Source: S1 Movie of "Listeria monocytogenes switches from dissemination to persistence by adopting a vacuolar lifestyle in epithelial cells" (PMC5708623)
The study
The authors infect human cell lines and primary hepatocytes with the bacterium Listeria monocytogenes under conditions meant to limit host cell death, and follow the bacteria and host cells for several days.

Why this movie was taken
It gives a live view of infection, to complement fixed-cell images. JEG3 human trophoblast cells, which grow as a monolayer, were infected with wild-type strain 10403S expressing mCherry, at a low dose (multiplicity of infection 0.1). The general infection protocol then keeps cells in medium with gentamicin (25 µg/ml) to kill bacteria outside cells. Single panel: bright field in grey shows the host cells, red is mCherry from the bacteria. 40x objective, 37°C, 5% CO2. One image per hour, the best focus hand-picked from 5 Z-positions covering 5 µm, then post-treated. Printed clock (h:min) runs from 4:00 to 73:00. Scale bar 50 µm. Black open arrows, seen in later frames, are the authors' marks on three chosen cells.

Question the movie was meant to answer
How do the number and location of the bacteria, across the monolayer and within individual cells, and the state of the host cells, change over about three days of infection?

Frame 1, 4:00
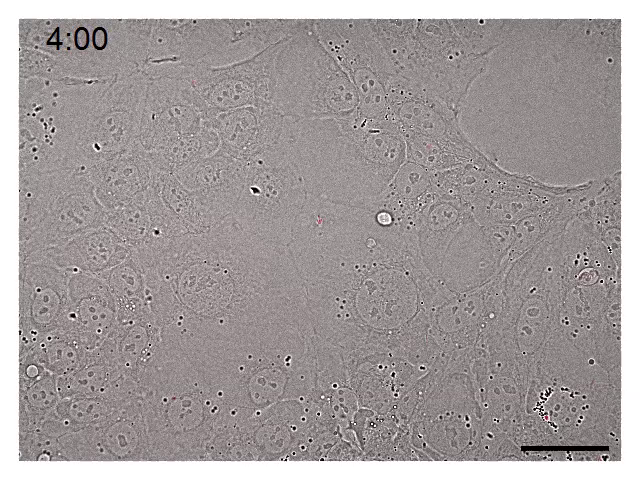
JEG3 trophoblast cells form a thin epithelial sheet that *Listeria* has only just begun to colonise. From other work, the bacterium enters such cells when InlA binds E-cadherin and InlB binds Met. It then breaks out of its vacuole with listeriolysin O and phospholipases, divides in the cytosol, and uses ActA to polymerise host actin, which propels it within the cell and into neighbours. Because gentamicin kills bacteria left outside, later growth should come mainly from bacteria inside cells, passed directly between hosts. The experiment asks how far that cycle goes over three days, where the bacteria end up, and whether the host cells survive them.

At four hours the host looks healthy: cells lie flat and joined, with smooth nuclei and clear nucleoli, some nuclei very large and probably polyploid, and a cell-free gap remains at one edge of the sheet. The dark granules around many nuclei carry no mCherry and are probably lipid droplets or other vesicles, not bacteria. mCherry marks only a few scattered specks, including a small cluster over one broad cell, as expected at one bacterium per ten cells. Bright field cannot show whether these bacteria are still in vacuoles or already cytosolic.

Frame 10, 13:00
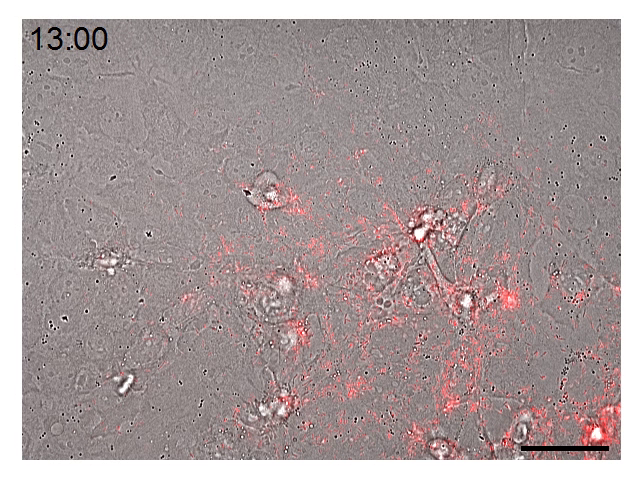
*Listeria* has entered its fast phase, multiplying inside host cells and passing into neighbours. The small cluster over the broad central cell and another near the lower-right granule-rich cell grew into compact foci by 6 to 8 h. mCherry-positive bacteria then scattered outward until the foci merged into one patch, and the area they cover rose from about 0.4% of the field at 7 h to 17% at 13 h. Gentamicin makes regrowth outside cells unlikely, and the contiguous spread fits ActA-driven passage from cell to cell, which implies that many bacteria are now cytosolic; no actin tails are resolved here.

Most infected cells remain flat, but by 13 h several within or beside the patch are shrunken, refractile and granular, probably stressed or dying. Similar cells lie where mCherry is scarce, so infection cannot explain them all. The giant central-left cell draws in by 6 h, is a ball on retraction fibres from 7 to 10 h, then re-spreads only partly and is rough and granular at 13 h; a failed mitosis or early damage would both fit. The infected cell over the first focus contracts at 9 h yet is flat by 10 h, so rounding can be reversed. Elsewhere, spreading cells close the gap in the sheet by about 8 h.

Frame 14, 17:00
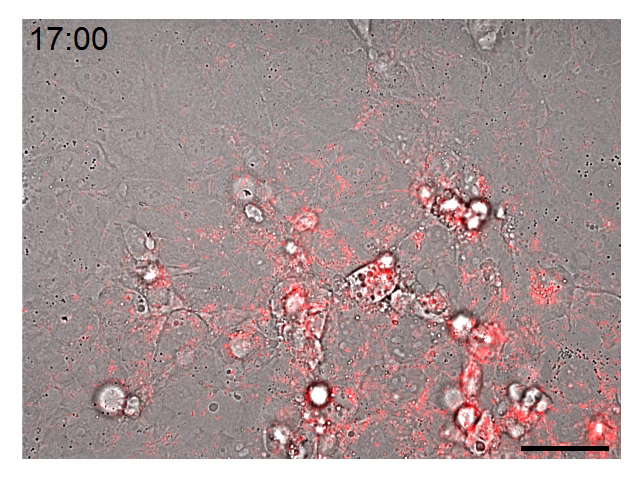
*Listeria* keeps spreading through the sheet while more of the heavily infected hosts lose their flat shape. Scattered mCherry now reaches well toward the upper edge and the left side, a continuous advance that still fits direct cell-to-cell passage. A flat cell on the right has also filled with bacteria without detaching, so a high load alone does not round a cell at once.

Elsewhere in the patch, host cells contract into bright, refractile bodies, many rimmed or filled with mCherry. One granular central cell rounds up by 15 to 16 h, then is angular and full of vacuoles at 17 h, probably dying. Its bacteria look denser partly because contraction packs them into a smaller, thicker cell. Between these bodies, flat cells with clear nuclei persist, so the sheet has not collapsed.

Not all rounding follows bacteria: the shrunken cell at far left gained mCherry only after it had already contracted, and a round cell at lower left shows almost none. It could be mitotic or detaching.

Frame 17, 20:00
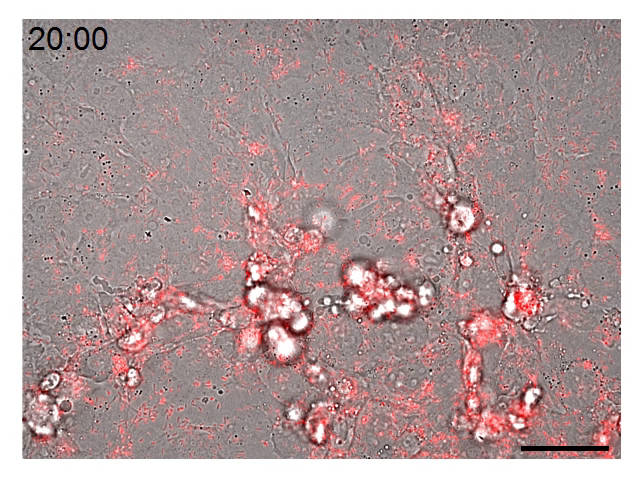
*Listeria* now occupies most of the sheet, and its worst-affected hosts are being gathered into raised clumps rather than leaving holes. The vacuolated central cell rounds by 18 h, then merges with the chain of granular cells beside it into one lobed, refractile mass by 20 h. A second mass forms to its left by 18 h and enlarges. Flat cells with clear nuclei and few bacteria lie just below the central mass, so neighbours may be squeezing dying cells upward, as infected epithelia do elsewhere; passive contraction and sticking would look similar. Blurred round bodies that come and go are probably cells detached above the focal plane.

The bacteria-filled flat cell on the right stays flat through 19 h, then apparently contracts within an hour, with beaded processes around it. This suggests delayed, abrupt collapse, though a nearby round cell may contribute.

Meanwhile, new mCherry foci appear among flat cells toward the upper edge and in spindly cells at left, so spread continues in attached hosts. The nearly bacteria-free round cell at lower left left its place by 18 h; its fate is unclear.

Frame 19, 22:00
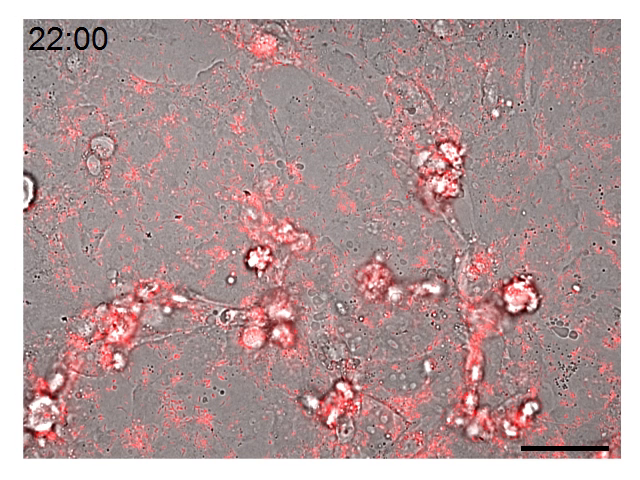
The most damaged hosts are now probably being shed, while the sheet beneath stays intact. Both central masses shrink. The right-hand one loosens at 21 h and by 22 h is one mCherry-speckled ball with a short fragment, and the left one loses its brightest lobes. Flat cells lie where they were, and at 21 h many attached cells show normal nuclei and nucleoli. This favours detachment with neighbours keeping or closing the ground, though some lobes may only have left focus.

Just below, a heavily infected cell or its neighbour swells into large clear blebs at 21 h, which give way to granular debris by 22 h. This suggests membrane failure, but bright field cannot tell lysis from late apoptosis.

New hosts round up meanwhile: granular cells at upper right draw into a clump trailing a thin process, and a bacterial focus at the top edge becomes a dense ball within an hour. The collapsed right-hand cell is now compact. *Listeria* thickens at upper left, yet some broad cells remain almost free of it.

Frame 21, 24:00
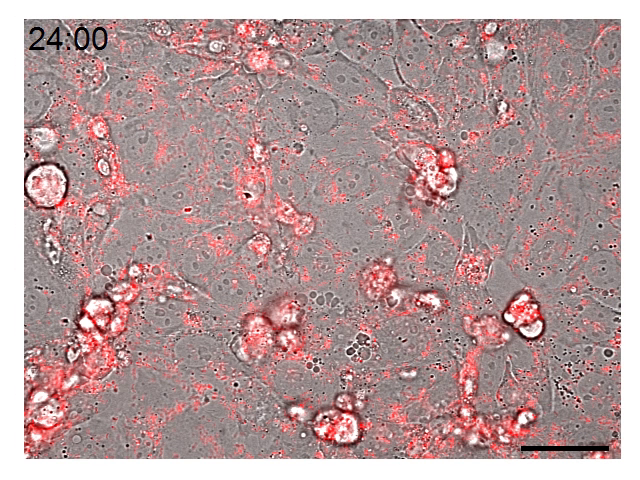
Heavily infected JEG3 hosts keep contracting, and one now shows what can follow: the cell swells. The bacteria-dense ball just above the left central mass pushes out a large, pale lobe by 23 h, then by 24 h is a compact body again, still packed with *Listeria*. That fits a dying cell briefly losing control of its volume. In the left-hand chain, the strands reaching toward the central mass thin or withdraw by 23 h, and the infected cells pull into a refractile clump that becomes several rounded bodies by 24 h. Flat cells with intact nuclei and nucleoli occupy the ground between.

Clearance looks slower than I suggested at 22 h: the speckled ball with its fragment and the lobed mass to its left are both still there, so dying hosts probably stay stuck to the sheet for hours. The bleb debris has left clusters of clear vesicles, and the right-hand collapsed cell now bulges into two lobes.

At far left, a cell becomes a large smooth sphere carrying mCherry; mitosis or detachment could explain it. *Listeria* has stopped gaining ground: mCherry covers about 46% of the field from 22 to 24 h, after rising every hour until then. Wide infection and host survival therefore coexist at one day.

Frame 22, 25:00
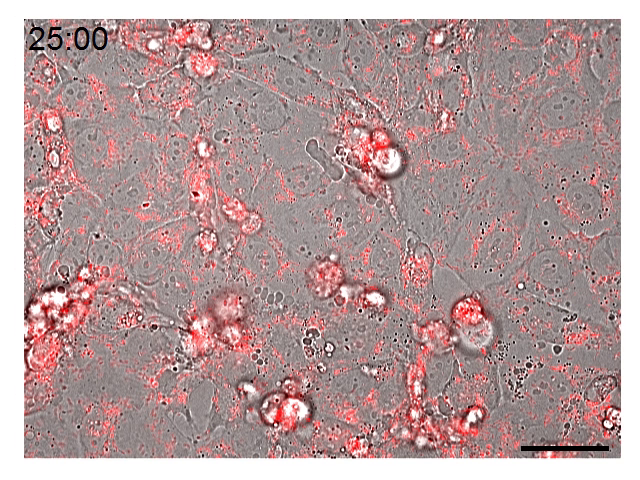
Dying hosts now lose control of their surface while the attached sheet carries on. The collapsed right-hand cell, two-lobed at 24 h, keeps its *Listeria* in one compact lobe and swells a large, smooth, nearly mCherry-free lobe beside it. That fits membrane ballooning away from the cortex with fluid entering, though an overlying cell would look similar. The upper-right clump also bulges into a bright, rounded lobe. One lobe of the left central mass blurs, probably lifting out of focus, and granular debris lies beside it.

Smooth, organelle-free patches with sharp edges appear beside the upper-right clump and near the bottom. They could be small gaps opened by retraction or thin blebs.

In one flat cell, mCherry-positive granules and clear vesicles become more distinct near an intact nucleus; these may be bacteria, vacuoles or captured debris. Bacterial load shows no obvious change. The field shifted, so the far-left sphere left view with its fate unknown.

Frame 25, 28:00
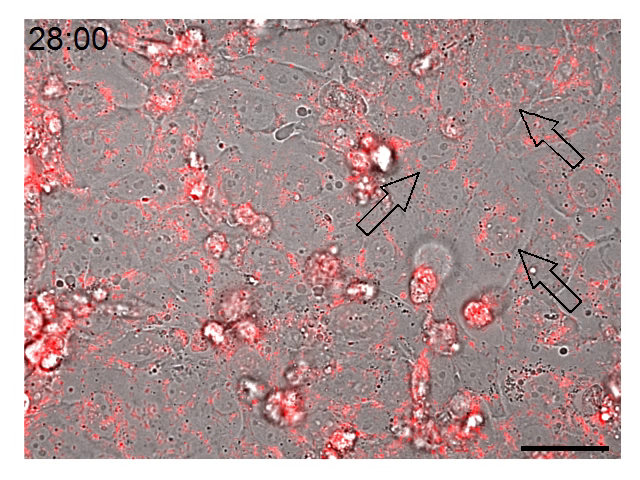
Infected JEG3 cells now die by a repeatable sequence: contraction, then ballooning, then loss of the balloon. The right-hand cell loses its smooth lobe by 26 h, leaving a compact body still packed with *Listeria*. Just above it, an attached, heavily infected cell contracts by 27 h and has a large, faint, nearly mCherry-free balloon by 28 h. This repeat favours a membrane blister over an overlying cell, and suggests the host loses volume control while most bacteria stay in the condensed remnant. Rupture remains unproven, because the first balloon could have detached whole.

The upper-right clump's round lobe follows a different course: by 26 h it has collapsed into an angular, very refractile body, and that body is still there at 28 h, so swelling can also end in condensation. The smooth patch beside it changes shape, then narrows by 28 h. That fits a small gap closed by neighbours, though a bleb could also retract.

The authors now mark three cells that stay flat, with visible nuclei and sparse to moderate mCherry around them. These cells, probably chosen for long-term tracking, show that bacteria in the sheet do not yet doom every host.

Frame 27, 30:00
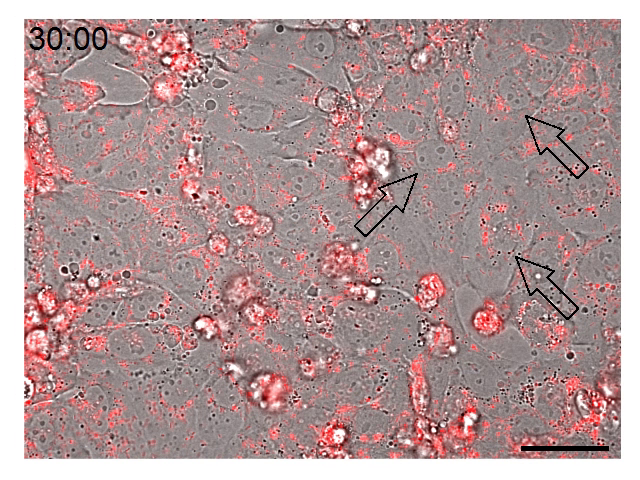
Dying hosts keep shedding membrane, and the sheet now strains at places where cells have pulled back. The second balloon is gone by 29 h, leaving a compact, rounded remnant still packed with *Listeria* and no obvious halo of scattered bacteria. The cell thus completes the sequence described at 28 h, though burst and whole release remain indistinguishable. A granular flat cell at upper centre loses its outline by 29 h and shrinks to vesicles and mCherry-speckled debris by 30 h, so some hosts appear to disintegrate without forming a tight ball.

At upper left, a smooth area gains sharp, concave borders at 30 h beside a withdrawing, mCherry-positive cell. These look like free cell edges under tension around a gap, although sharper focus exaggerates them. A smaller smooth patch beside the collapsed right-hand cell could be a gap or a thin lamella.

The three marked cells stay flat with visible nuclei, and the lower one carries bacteria around its nucleus. *Listeria* shows no clear overall increase.

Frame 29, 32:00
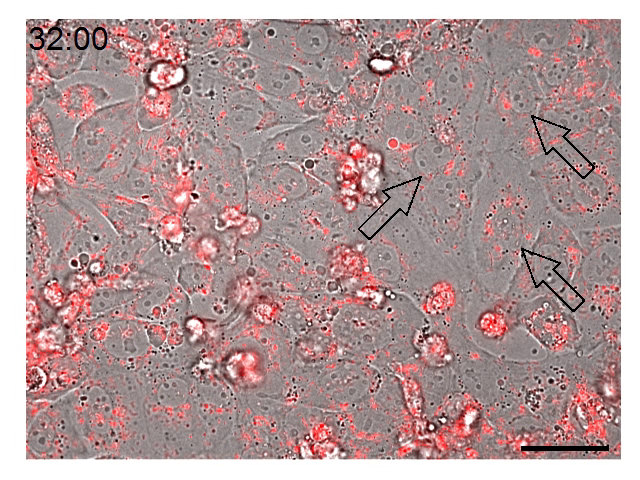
The JEG3 sheet is still repairing itself as scattered hosts contract. The mCherry-positive cell at upper left, which I called withdrawing at 30 h, instead spreads again by 31 h and holds *Listeria* in a ring around its nucleus. Its retraction was therefore reversible, though part of the smooth area beside it persists.

At upper centre, two round bodies, one pale and one granular, stand at 31 h exactly where the granular cell was breaking up, and by 32 h only mCherry-speckled granular material remains. They are therefore more likely swollen pieces of that dying cell than daughters of a division, though hourly frames cannot exclude a second cell.

Other hosts worsen. The granular cell beside the collapsed right-hand remnants draws into a sharply outlined oval, concentrating its bacteria, and a new granular, bacteria-rich body rounds up in the left-hand chain by 31 h. At upper left, part of the infected clump becomes a very refractile, compact body.

The three marked cells stay flat with visible nuclei. *Listeria* stays scattered around them without obvious growth, so dense infection and collapse remain uneven from cell to cell.

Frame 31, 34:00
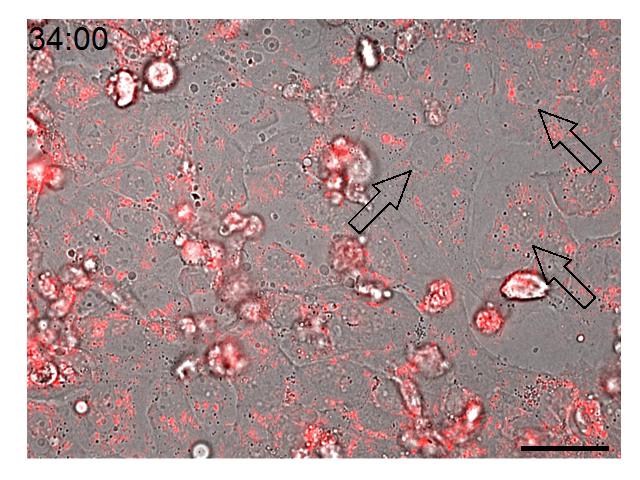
Infected JEG3 hosts keep losing their hold on the sheet, and two now show how quickly this happens. At upper left, the bacteria-rich cell whose flat margin lay below the refractile body contracts by 33 h into a spiky ball trailing retraction fibres, then by 34 h is a compact, refractile body edged with beads. This order suggests actomyosin pulls the cell in while some adhesions still hold, followed by blebbing and probably death. The granular oval beside the collapsed right-hand remnants is still granular and angular at 33 h, then condenses within an hour into a very refractile spindle. The smooth ground beside it could be a gap or a thin lamella.

In the left-hand chain, one bacteria-filled body is fringed with small blebs at 33 h, less so at 34 h.

The three marked cells stay flat, but *Listeria* around them is now thinning: mCherry covers about 18% of their part of the sheet, against about 27% at 28 h. Death, dispersal or dilution among dividing hosts could each explain it, and softer focus may add to it.

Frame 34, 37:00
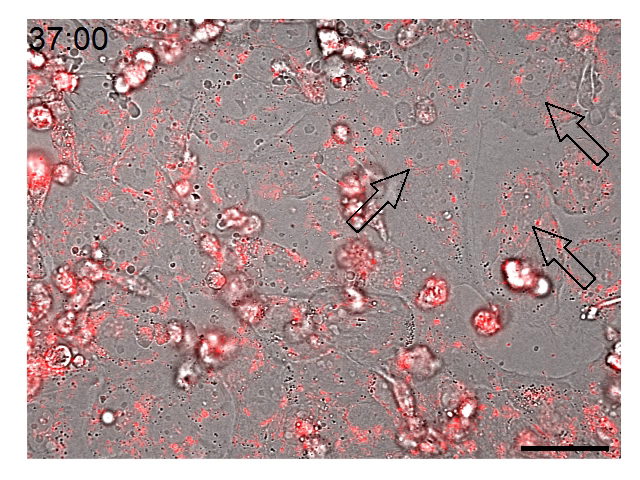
Infected JEG3 cells still collapse one by one, each within about an hour, after many hours spent flat with their bacteria. At upper left, a flat cell with scattered *Listeria* is still spread at 36 h. By 37 h it has apparently become a bacteria-dense ball, with long retraction fibres showing where adhesions still hold. The refractile spindle beside the right-hand remnants rounds by 35 h and carries smooth blebs at 36 h and 37 h, so contraction again comes before ballooning.

Dead hosts are moved about more than removed. The bacteria-filled body that stood in the left-hand chain is gone from its place by 35 h, exposing flat, infected ground, while a similar body appears about 30 µm away against the central mass; it has probably slid there. The upper-right clump loses its pale lobe, and a small mCherry-positive ball stands apart from it.

The smooth area below the right-hand remnants gains a clearer rounded border, but gap and broad, thin cell both remain possible. The three marked cells stay flat. *Listeria* around them keeps thinning, to about 16% of that part of the sheet, even though focus is now sharp, so some bacteria have probably been lost from attached hosts.

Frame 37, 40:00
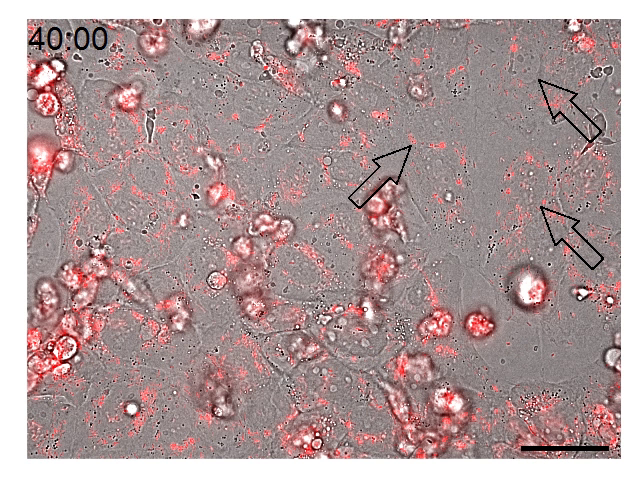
Dying JEG3 hosts keep ballooning, and a host already condensed can do it again. The right-hand refractile body, lobed at 37 and 38 h, fuses its blebs by 39 h and becomes one swollen sphere by 40 h, with *Listeria* packed to one side. The leftmost compact remnant beside it shows a large, pale lobe at 38 h that is gone by 39 h, leaving the bacteria-dense body among vesicles. The upper-left refractile body follows the same course: pale lobe at 39 h, compact remnant at 40 h. Fluid entry through failing membranes probably drives the swelling, but rupture is still unseen.

The smooth area below is probably bare ground. A small dark speck inside it keeps its place within about 2 µm while the marked cells above move roughly 10 to 15 µm away, as debris stuck to the substrate would. Dark granules and mCherry specks along its upper side mark thin margins of neighbouring cells.

The marked cells stay flat and are migrating. Their bacteria still decline: mCherry now covers about 35% of the field, down from 46% at one day. Where foci remain they look as bright as before, which fits fewer bacteria better than fading mCherry alone.

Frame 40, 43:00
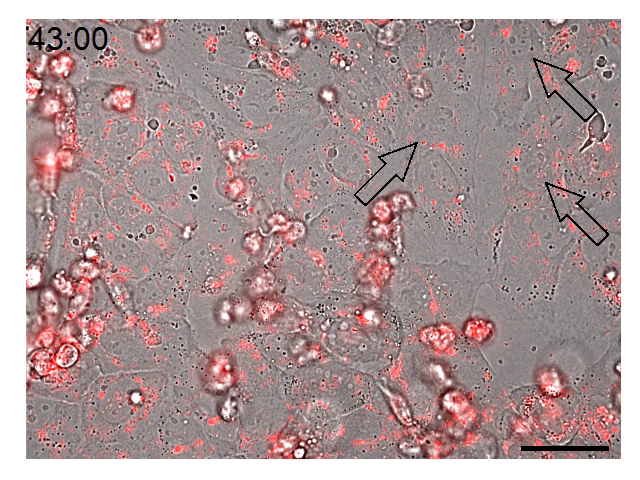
Dying JEG3 hosts now show how the balloon ends: it empties rather than simply floating away. The swollen right-hand body apparently rolls about 50 µm across the smooth area by 41 h, so its attachment was already weak. Its clear lobe then fades at 42 h and is a barely visible disc by 43 h, while most *Listeria* stay in the condensed remnant. A second large balloon, near the bottom, appears at 41 h, fades at 42 h and is gone by 43 h. Losing contrast this way fits a leaky membrane whose contents equilibrate with the medium, though lifting out of focus could add to it.

A loose body lying between the left-hand chain and the central mass drifts across and reaches that mass by 43 h, so clumps probably grow partly by sticking. At lower left, another infected host condenses into a second rimmed, bacteria-dense ball by 43 h.

The marked cells stay flat with visible nuclei and sparse *Listeria*; two shift upward with their arrows, suggesting infected survivors still migrate.

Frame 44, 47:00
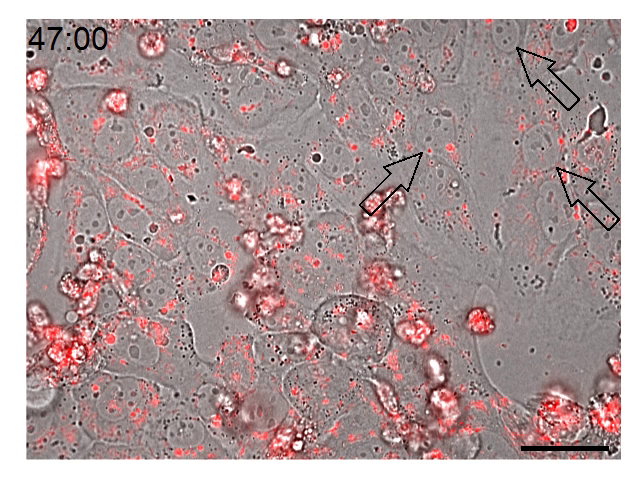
Infected JEG3 hosts are still pulling in, though not all at the same speed. At lower right, two *Listeria*-rich cells still partly spread at 43 h become dense, refractile balls by 47 h, while at lower left two rimmed round bodies lose their clear margins between 45 and 46 h, leaving a bacteria-dense cluster. Another bacteria-packed ball near the bottom swells at 44 h and pales by 45 h, the same loss of volume control.

The broad, vacuole-rich cell below the central mass changes slowly: its thin border becomes a thick, rounded rim from 45 h and it shrinks modestly. It may be contracting around its own bacteria, or carrying an engulfed dead neighbour, since a bright mCherry-rich body lies over or within it.

The large smooth area shows no nucleus even in this sharper focus, and the specks inside it keep their places, both as expected of a gap.

The marked cells stay flat with clear nuclei. *Listeria* there is sparse and now partly gathered into rounded, compact spots; one bright spot lies beside the nucleus of the middle marked cell. Clustering or capture in vacuoles could produce this, though bright field shows no vacuole membrane around them.

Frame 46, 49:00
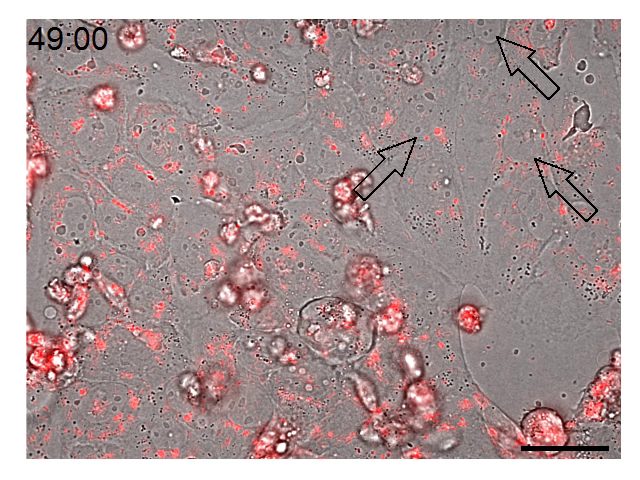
Infected JEG3 cells at the edge of the sheet are finishing their contraction while other attached cells hold on around them. Of the two *Listeria*-rich balls at lower right, the left one still has retraction fibres on its upper side at 48 h, but by 49 h these are gone and it is a smooth, sharply rimmed sphere. Its adhesions have probably been released, letting the cortex round up fully. Its neighbour stays irregular, with a beaded margin.

The broad vacuole-rich cell becomes rounder by 49 h, and a clear margin separates much of its rim from the granular, bacteria-bearing contents. This fits fluid entering as the contents condense, and favours a damaged cell over a healthy one digesting a neighbour.

The large smooth area keeps its taut left edge, but faint, uneven borders appear along its upper side at 48 h, as if thin lamellae were spreading into a gap. The smaller smooth patch below the left-hand chain loses its sharp border, probably by closing, though contrast is softer here. The marked cells stay flat with few bacteria, and mCherry over the whole field has eased to about 30%, so surviving hosts are not being refilled.

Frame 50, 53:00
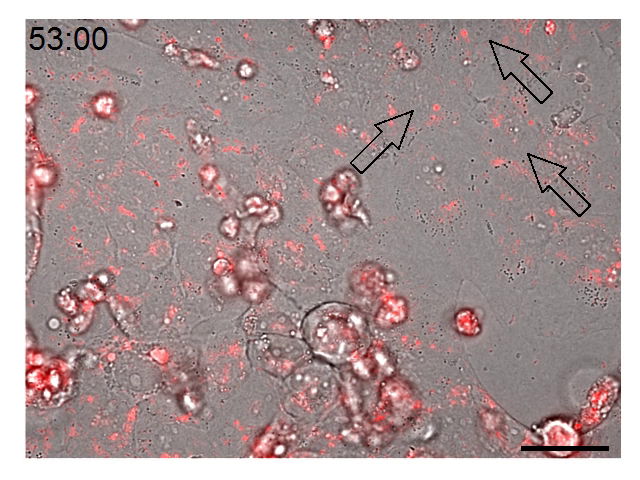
Damage in the sheet below the central mass now spreads beyond one cell. The vacuole-rich cell draws into a smaller, thick-rimmed sphere by 52 h, while cells or compartments on its lower-left side gain sharp borders in the same hour, with fine strands running outward. Neighbours are probably being pulled or lifted into a mound, though touching balloons from dying cells would look similar. A small refractile body beside them joins the clump as its mCherry-rich part comes into view.

At lower right, the smooth sphere becomes a more refractile, compact body from 51 h and carries small blebs by 52 h, so the rounding I described at 49 h was a stage rather than an endpoint. Its *Listeria*-rich neighbour has a large balloon at 51 h that pales to a faint disc by 53 h, leaving an elongated remnant that retains bacteria: again swelling, then probable leakage.

The smooth area keeps its curved left edge and has not closed. Around the marked cells *Listeria* remains sparse, at roughly half the coverage of 28 h or less; softer focus hides their nuclei and makes this hour a poor one for comparing loads.

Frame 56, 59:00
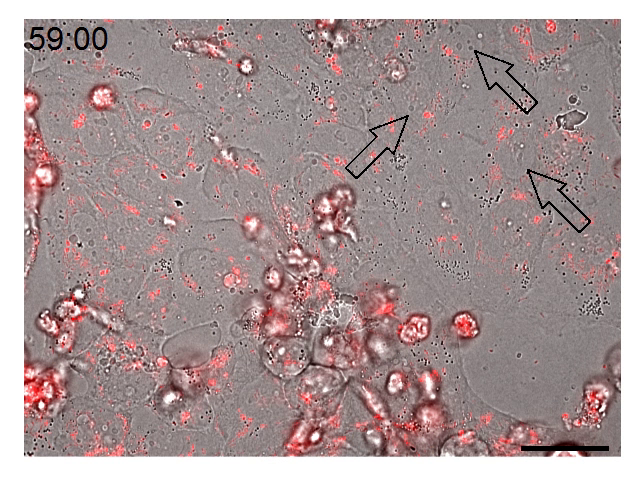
The vacuole-rich JEG3 cell finally gives way, after hours as a rounded but intact sphere. Its thick rim holds through 56 h, becomes lobed on its inner side at 57 h and pushes out one bright bleb at 58 h; by 59 h the rim has gone, leaving granular contents below frothy, lacy material. Loss of a refractile rim within an hour is the strongest sign so far of membrane failure, which I could only infer for the balloons, although escape of its contents is not shown. A mCherry-rich patch now lies up and to the left of it. It could be *Listeria* set free, or an infected neighbour pulling in beside the froth; freed bacteria should meet gentamicin.

In the same hour, bodies of the left central mass jump roughly 40 µm toward the collapsed cell, probably dragged through shared strands, though flow could contribute. The smooth, sharply edged area farther left, faint a few hours earlier, is now wide and clear. It is likely a gap that was already forming, so the collapse alone did not open it.

The lower-right smooth area remains unclosed. The marked cells stay flat through the nearby collapse, with *Listeria* sparse and mCherry over the field down to about 27%.

